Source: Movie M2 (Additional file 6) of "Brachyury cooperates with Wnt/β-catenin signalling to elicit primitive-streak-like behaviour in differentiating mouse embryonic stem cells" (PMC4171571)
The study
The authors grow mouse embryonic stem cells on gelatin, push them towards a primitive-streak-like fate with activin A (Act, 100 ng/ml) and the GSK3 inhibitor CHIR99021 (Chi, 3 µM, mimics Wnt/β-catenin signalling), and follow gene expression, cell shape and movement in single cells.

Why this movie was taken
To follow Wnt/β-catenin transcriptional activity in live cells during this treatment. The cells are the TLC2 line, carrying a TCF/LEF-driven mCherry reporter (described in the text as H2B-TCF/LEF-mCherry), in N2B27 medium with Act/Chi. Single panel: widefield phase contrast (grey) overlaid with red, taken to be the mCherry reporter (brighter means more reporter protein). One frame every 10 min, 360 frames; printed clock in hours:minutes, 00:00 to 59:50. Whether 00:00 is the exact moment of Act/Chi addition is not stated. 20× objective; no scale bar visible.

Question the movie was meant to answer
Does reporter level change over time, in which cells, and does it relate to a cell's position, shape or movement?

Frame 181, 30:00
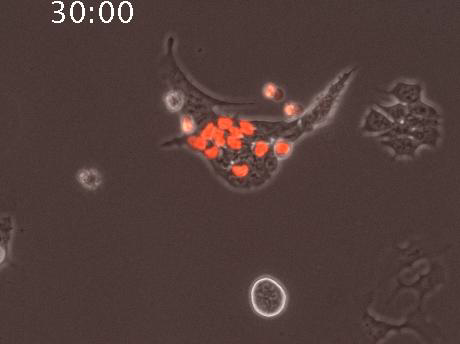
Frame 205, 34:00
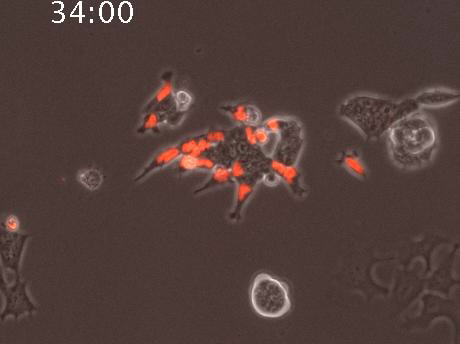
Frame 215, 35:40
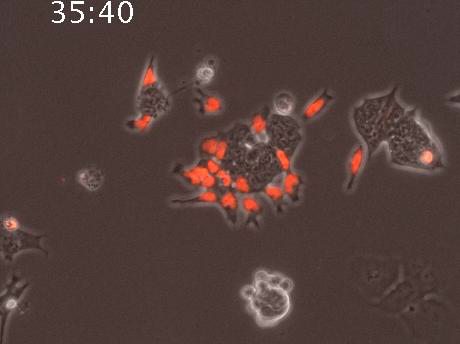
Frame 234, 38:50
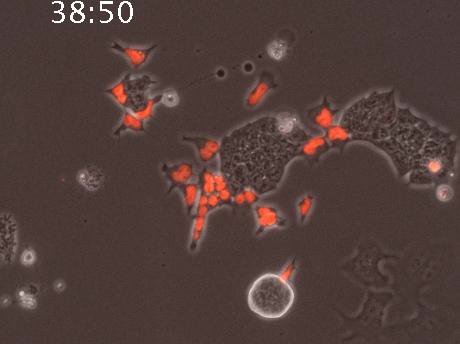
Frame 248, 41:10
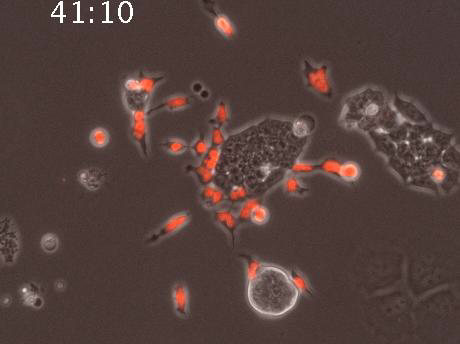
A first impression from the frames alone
The whole positive family goes from packed to dispersing within a few hours, about a day after the reporter is already high. Seen: bright cells are packed on one side from about 20:00 to 30:00, then by 32:20-35:40 cells around the whole group elongate, lead protrusions and detach. At least one division (30:40) falls at the start of this window. Inference: sibling cells may share a timer, such as an accumulating Brachyury/Snail-type programme or a set number of divisions, rather than responding directly to the reporter level. Crowding or loss of the neighbouring dark arm are alternatives. Display saturation hides any late rise.

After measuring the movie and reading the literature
Wnt-bright cell patch breaks up together
In one mouse stem-cell colony, one packed patch of roughly 15 Wnt-reporter-bright cells broke into separate pieces over about five hours, but only about 5 of some 20 bright cells had left the main mass by the end of that time, and a single patch cannot show whether related cells share a clock.

The shared-timer idea cannot be tested here. It needs several families with different reporter onsets, lineage tracks, and Brachyury or E-cadherin in the same cells; this field offers one bright patch before 36 h, and M1 has no Wnt reporter or lineage mark.

What is seen is a break-up in that one patch. The share of bright area in the largest piece falls from 0.99 at 29 h to 0.39 at 33 h, with a change-point at 31:30-31:50, and no frame jump marks this window. It comes 22-24 h after the reporter is clearly up. The patch appears to come from two bright cells, both dividing within about 40 min to give four by 8:00; later growth to about 15 fits, but was not tracked.

'Whole family dispersing' is too strong. At 35:40 about 5 of 20 bright cells are off the main mass, two of them on a torn fragment, and about 7-8 of the remaining 15 show a clear protrusion. The first leaver re-attached. Two divisions occur at the start; three of four daughters visibly protrude soon after, but both mothers had left the patch before dividing, which speaks against mitosis as the first step.

Several measurements go against a simple switch. The patch was also loose at 15 h and spread briefly near 24 h. Bright cells do move outward by eye, but the core red fraction did not fall at 34-35 h, angular coverage did not clearly change, and the outline is unreliable when colonies fuse. Nuclear elongation rises only from 1.27 to 1.45. A third or more of bright pixels are clipped, so reporter behaviour at the switch is unknown.

My inference is that this is the EMT the paper describes: Wnt reporter up, Brachyury and EMT, reporter down, with E-cadherin lost at 48 h and incomplete EMT without Brachyury. None of these is imaged in these cells. Pulling by the dark arm may contribute, though the pieces stay apart after it snaps. M1 colonies loosen from about 18-25 h, so hour-scale loosening is ordinary, while its onset differs.

Figure 4H shows before and after but skips the change. A Brachyury-onset clock in embryoid bodies and transcriptional memory in ES-cell families are published. What remains new is a description of one patch, and a question that needs many marked families and staggered Chi addition.

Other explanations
1) Inherited family timer from reporter onset (about 0.1): no test possible with N = 1 patch. For: loosening within hours, about a day after onset; two founders divide within about 40 min. Against: onset is spread (about 29-34 h) and about 15 of 20 are still on the main mass at 35:40.
2) Division number or mitosis as trigger (about 0.08). For: timing near the fourth doubling by count; 3 of 4 daughters of the two tracked divisions visibly protrude. Against: 2 of 2 mothers left the patch before dividing; earlier rounds gave no lasting break-up.
3) Pulling by the dark arm (about 0.12, likely contributor to the torn fragment). For: arm joins the right colony about 31-33 h, snaps about 33:10. Against: some loosening precedes maximal stretch; pieces stay separate afterwards (largest share 0.41-0.46). No strain measurement made.
4) Crowding (about 0.04): rises with time, not separable.
5) Display or segmentation artefact (about 0.01): break-up is visible by eye without frame jumps. Saturation still prevents judging reporter level.

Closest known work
Nearest: the source, PMC4171571 (passages and figures opened): same line, treatment and sequence. Left as new: only the within-patch description (timing of break-up, few leaving, 2 founders, division timing) in one patch.
PMC4987683 (passages opened): embryoid bodies share a course once Brachyury-GFP starts; per aggregate, not sibling dispersal.
PMC6418128 (passages opened): sister mouse ES cells have correlated transcription and multi-generation family memory; no EMT.
Search entries only, not opened: PMC10171865 (asynchronous ingression at the mouse streak); PMC4029171 (community effect in chick EMT); PMC13160121 (WNT-activated human cells segregate); PMC9033300 (E-cadherin loss in parts of gastruloids); PMC5833898 (sister ES cell asymmetry).

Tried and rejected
Watershed counts and neighbour distances in the packed phase (merged nuclei). Rim, core and angular-coverage measures: mixed result and unstable outline, so movement to the rim is by eye only. Peak counting: about 20 but doubles and misses nuclei. Nuclear elongation: weak. Second bright family: none usable before 36 h. My earlier wording 'every outer cell protrusive', 'rings the core', 'selective for bright cells' and 'all four daughters lead' is withdrawn or narrowed to counts.

